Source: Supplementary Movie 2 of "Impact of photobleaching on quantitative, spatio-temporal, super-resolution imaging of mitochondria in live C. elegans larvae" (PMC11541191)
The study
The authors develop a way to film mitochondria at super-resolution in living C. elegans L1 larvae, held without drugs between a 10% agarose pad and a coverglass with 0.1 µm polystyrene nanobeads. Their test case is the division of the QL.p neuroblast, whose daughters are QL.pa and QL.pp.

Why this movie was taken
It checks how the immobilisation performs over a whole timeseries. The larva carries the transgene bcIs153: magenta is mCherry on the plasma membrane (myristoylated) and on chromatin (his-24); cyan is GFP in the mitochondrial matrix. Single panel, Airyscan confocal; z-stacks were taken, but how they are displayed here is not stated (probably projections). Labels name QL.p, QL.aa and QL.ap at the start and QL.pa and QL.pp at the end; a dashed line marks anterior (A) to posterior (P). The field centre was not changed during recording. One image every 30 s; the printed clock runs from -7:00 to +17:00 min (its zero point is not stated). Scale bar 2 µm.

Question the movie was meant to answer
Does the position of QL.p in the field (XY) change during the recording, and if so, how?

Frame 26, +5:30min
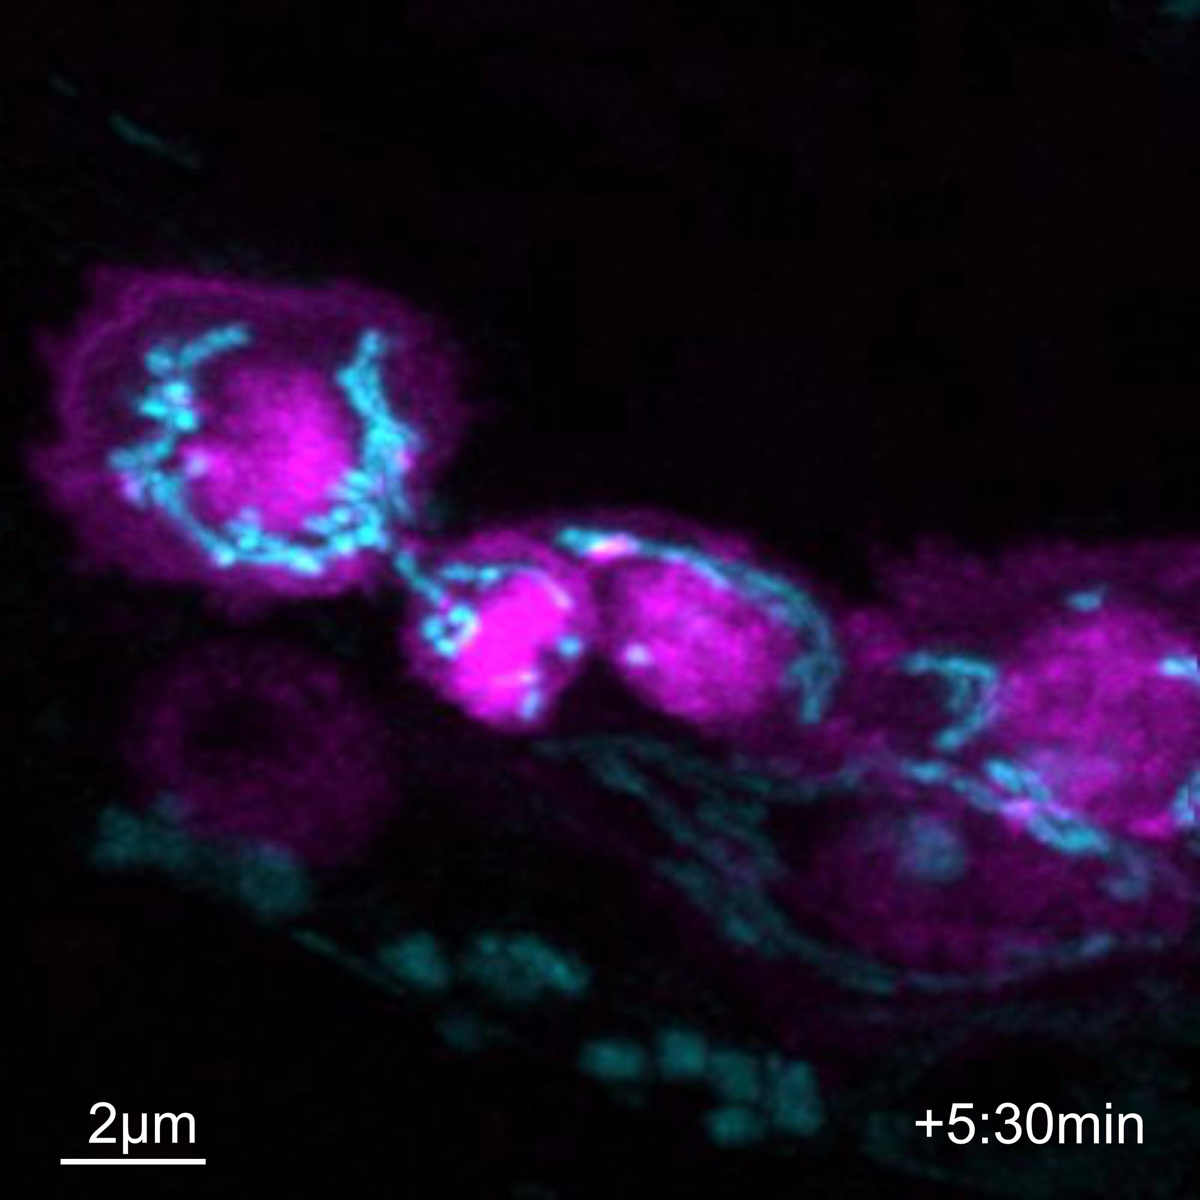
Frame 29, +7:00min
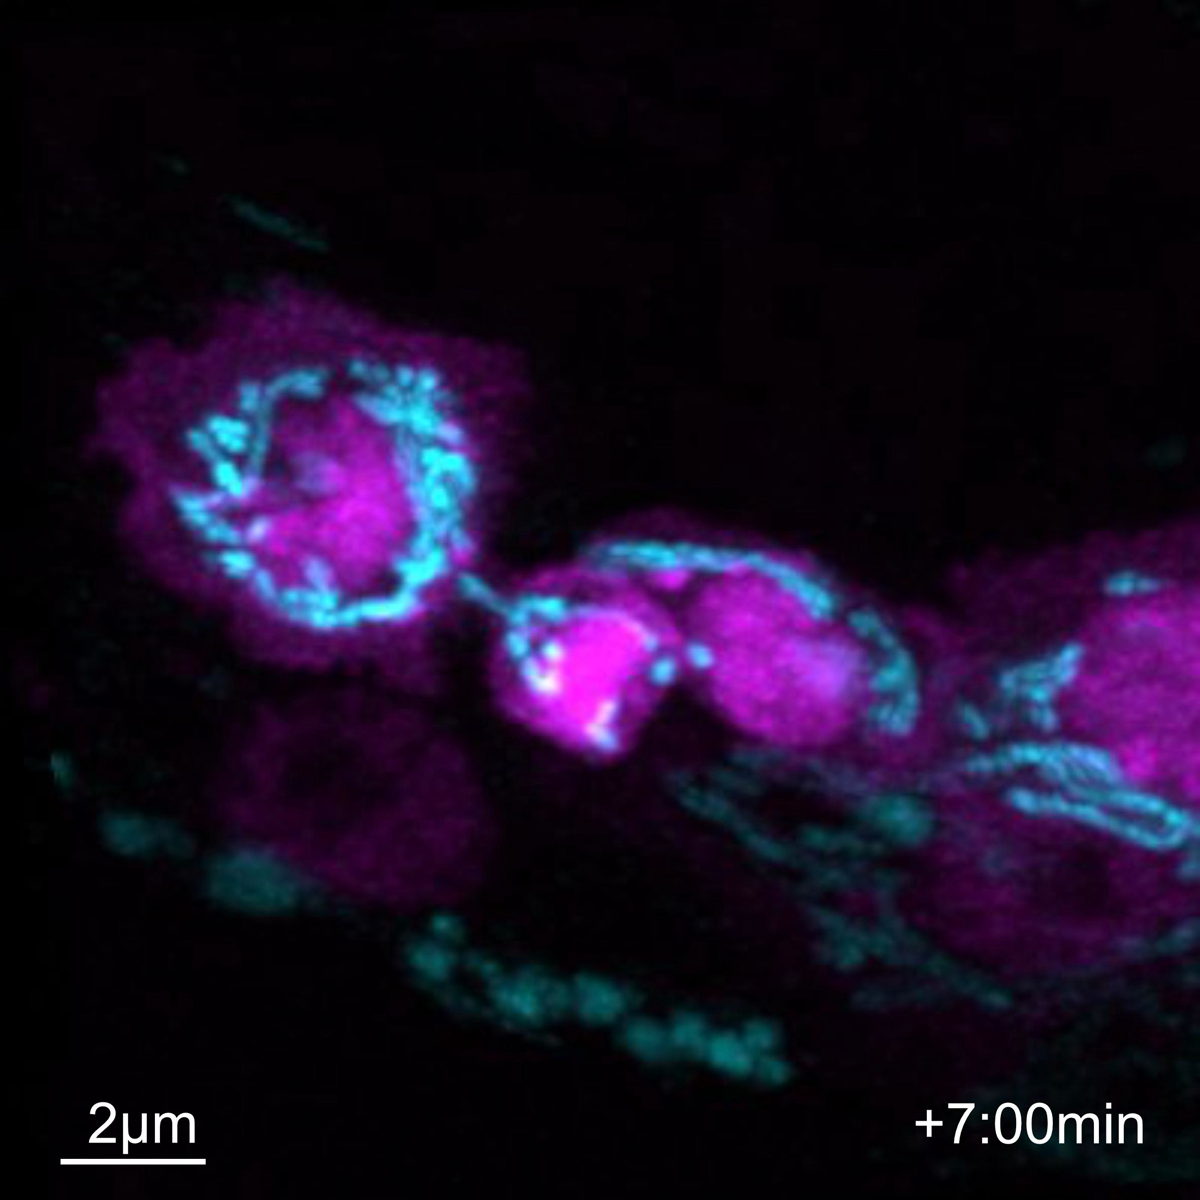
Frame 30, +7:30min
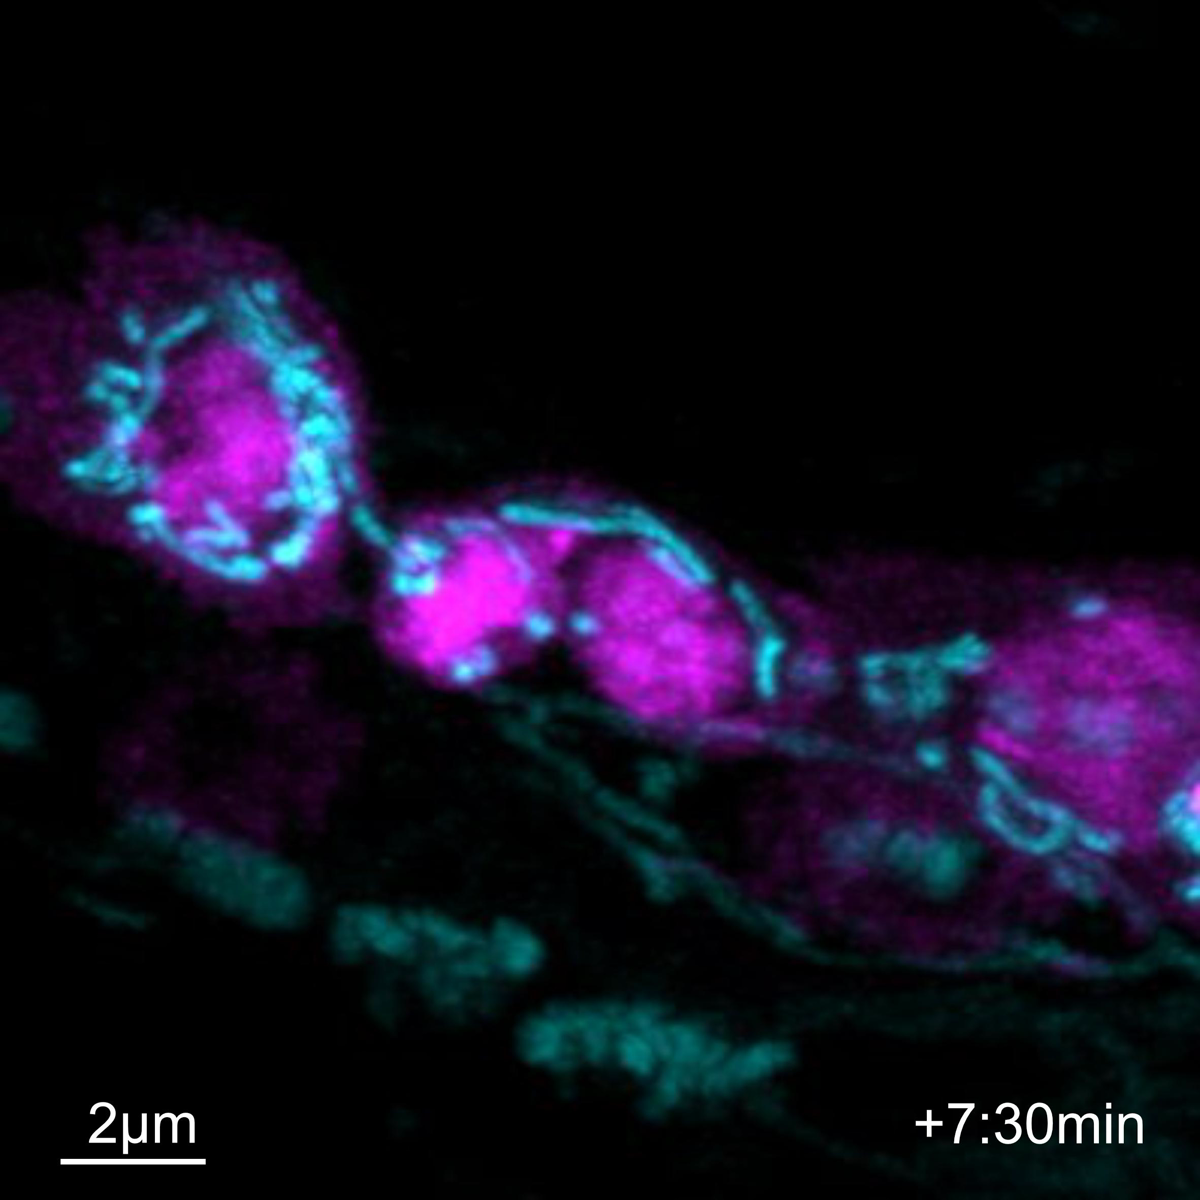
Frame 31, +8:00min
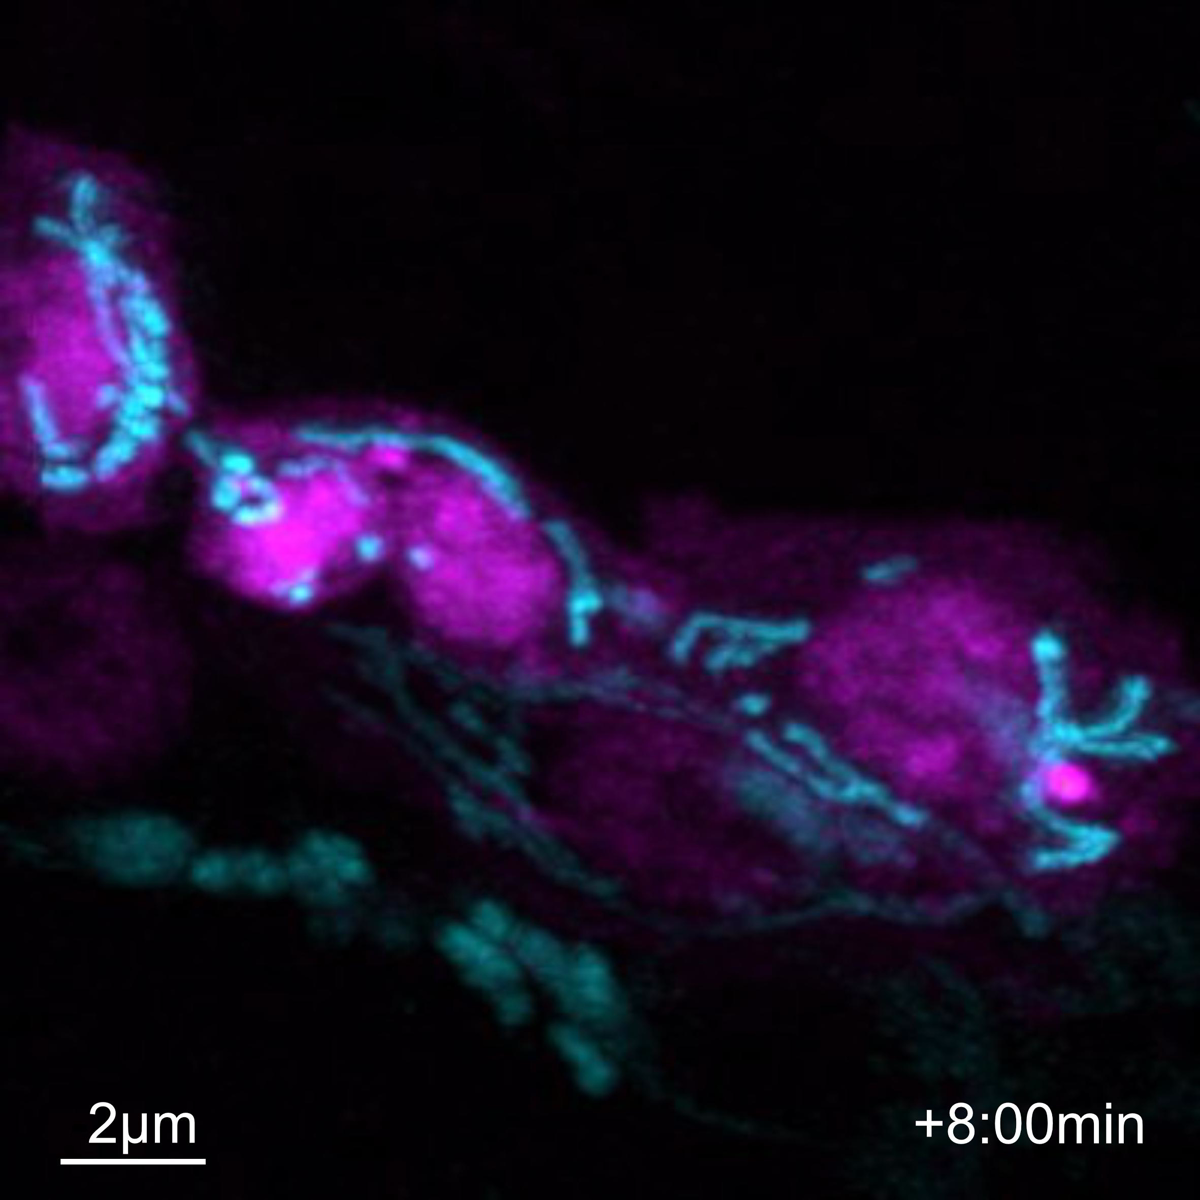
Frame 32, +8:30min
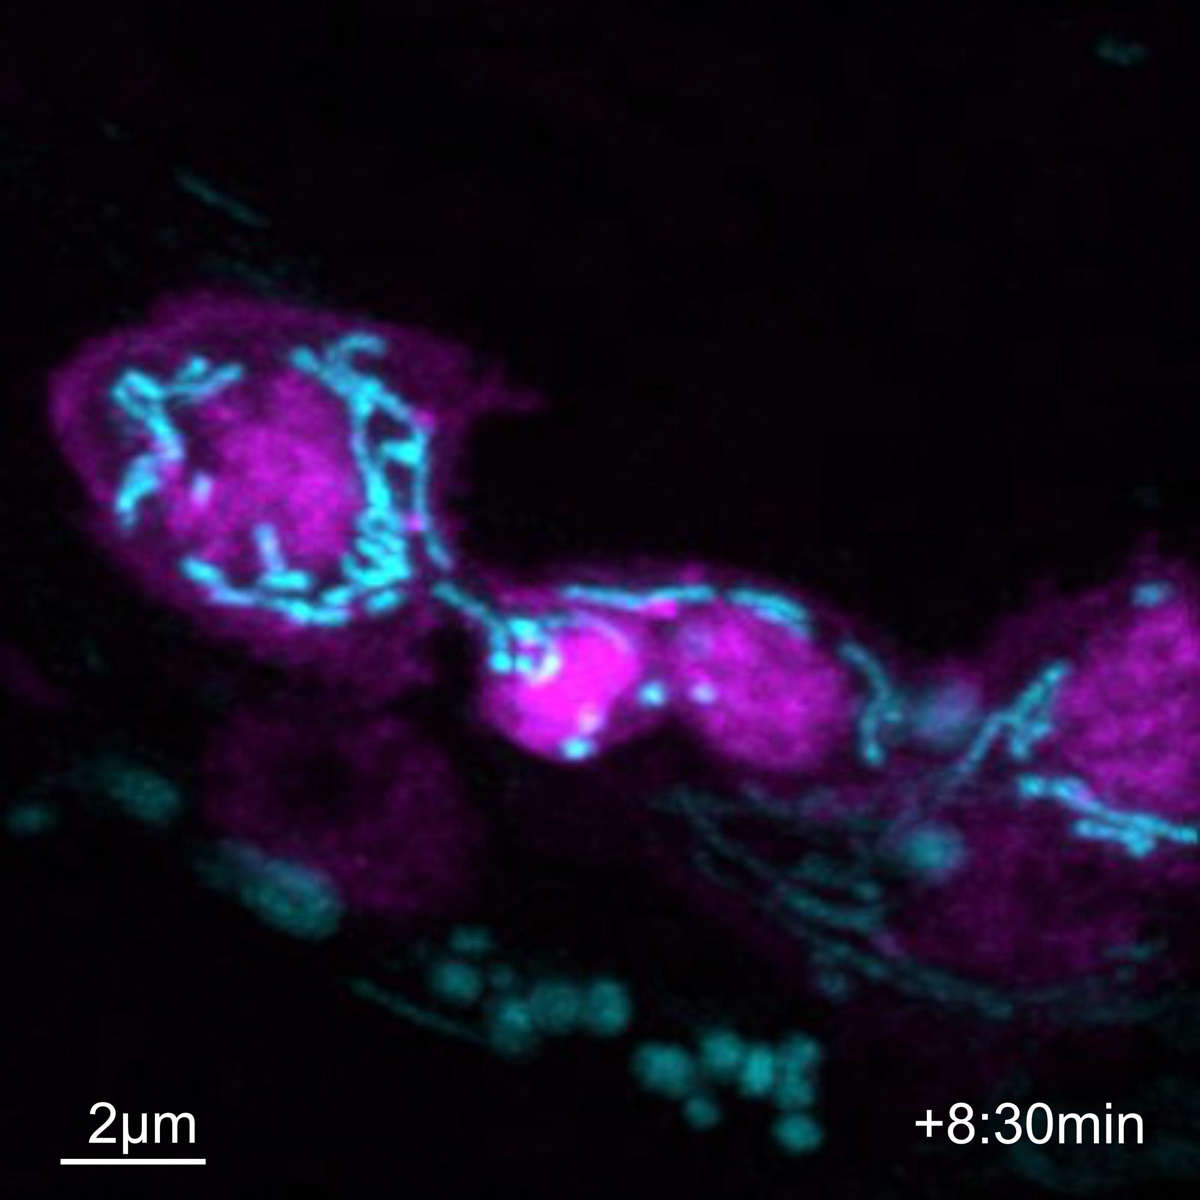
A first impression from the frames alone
A mitochondrion stays in the intercellular neck for over 8 minutes, then fades. Seen: a thin matrix-GFP strand projects from QL.pp into the neck from about +5:30. It is crisp at +10:00 to +12:30, thinner at +13:30 to +14:30, beaded or faint by +15:30 and barely traceable at +16:30. Some frames show a small gap before QL.pa's network and others near-contact. Over the same late period QL.pp's neck-facing mitochondria look bulkier. Inference: a trapped mitochondrion may be drawn back into QL.pp, cut, or locally degraded as the bridge matures, so its fading could mark a late step in abscission. A late route for mitochondrial exchange between a surviving and a dying daughter is also possible. Projection, bleaching and tilt are alternatives, though uniform bleaching would not pick out this strand.

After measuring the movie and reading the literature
Mitochondrion lingers in dividing-cell bridge, then fades
In one filmed worm cell division, a thread-like mitochondrion sits in the thin bridge between the two daughter cells for about nine minutes and then fades to almost nothing within about two minutes, an event the authors already use to mark the end of division.

This rests on one strand in one division. Tests that would settle its cause (z-slices, a midbody marker, an outer-membrane marker, a second long recording) cannot be run here.

When QL.p divides, mitochondria are squeezed through the furrow between surviving QL.pa and dying QL.pp. Strands already cross the neck at +2:30 to +4:30 and are reduced to one by about +5:30, so the first reader's strand is the remnant of that bundle, not a new projection.

Its persistence and loss are real. Net strand GFP holds at 103 +/- 12 in 15 frames, +5:30 to +12:30, halves by about +14:00 and averages 12% of plateau from +15:00; without bleed-through correction, 27%. QL.pa's mitochondria keep their brightness, bright references fall 5-11%, and neck mCherry doubles. General bleaching or loss of the neck from the field is therefore insufficient, though depth and an overlying lamella cannot be excluded in a projection.

How it goes is unresolved. I first read mid-strand thinning with a fixed tip. A control went against both: mid-strand is already dimmest in 9 of 15 plateau frames, and the tip comes back from 2.9 to about 2.4 um from the QL.pp nucleus. The QL.pp third fades last, which favours draining or withdrawal towards QL.pp, but nearby QL.pp mitochondria may contaminate it, no GFP rise is seen in QL.pp, and a faint thread stays to +16:30, which favours thinning or cutting in place. The 'bulkier' QL.pp mitochondria are not supported. A gap to QL.pa usually persists, and exchange or local degradation has no positive evidence.

The source paper makes the core ordinary. It defines the end of division as the first image without mitochondria in the bridge and plots the time to it in 30 divisions, about 5-16 min. Clearance here, about 15 min after metaphase, is late but inside that range. Three of three printed time series show bridge mitochondria, all clearing sooner. Movie 1 cannot test this.

What is left as new is a single time course. The companion paper's passages on this division do not describe it; furrow mitochondria are known in HeLa and pulled-out tubules that are cut or retracted are known in cultured cells. A link to abscission itself is untested.

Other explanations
1) Drawn or drained into QL.pp: QL.pp third fades last and tip returns about 0.4 um; against, a faint thread stays to +16:30 and QL.pp front GFP does not rise (expected gain near noise). 0.4. 2) Thinned below resolution or cut in place: thread remains, tip still about 2.4 um from QL.pp, width at resolution limit; against, mid-first loss failed the control (9 of 15 plateau frames). 0.4. 3) Local degradation: no specific evidence; paper reports unchanged mitochondrial quantity through division. 0.05. 4) Depth or tilt, projection: neck mCherry rises and references hold, but a QL.pa lamella may overlie the neck and z is missing. 0.1. 5) General bleaching: insufficient (5-11% against 88%, or 73% uncorrected). 6) Strand in a QL.aa process: its mitochondrion abuts the strand base from about +10:00, but the origin is the QL.p bundle. 0.05. 7) Exchange between daughters: gap usually present; a residue by QL.pa at +16:00 (pa third 0.73, one frame) is probably overlap. Untested.

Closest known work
Nearest: PMC11541191 (source, opened): same cell, strain and event as endpoint; new here is only one time course of the last bridge mitochondrion. PMC12322191 (passages opened): same division, segregation plus fission/fusion by stage; no lingering strand in the passages read, its supplements and movies not seen. PMC3749163 (opened): HeLa mitochondria at the furrow to late cytokinesis; no single strand followed. PMC10998583 (opened): thin tubules pulled out, then cut or retracted, sometimes without matrix; cultured cells, not a cytokinetic bridge.

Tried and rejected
Withdrawn after a control: 'mid-strand dims first' and 'tip stays in place' (the kymograph zero was the by-eye tip, so that was circular). Rejected: bleaching as sufficient, mCherry bleed-through as the source of the plateau strand, neck leaving the field, a GFP step in QL.pp. QL.pp ridge values too noisy to use. Strand ends by eye; a check jitters them by 4 px (about 0.06 um). Nine literature searches; none gave this exact event, which is weak evidence of absence.

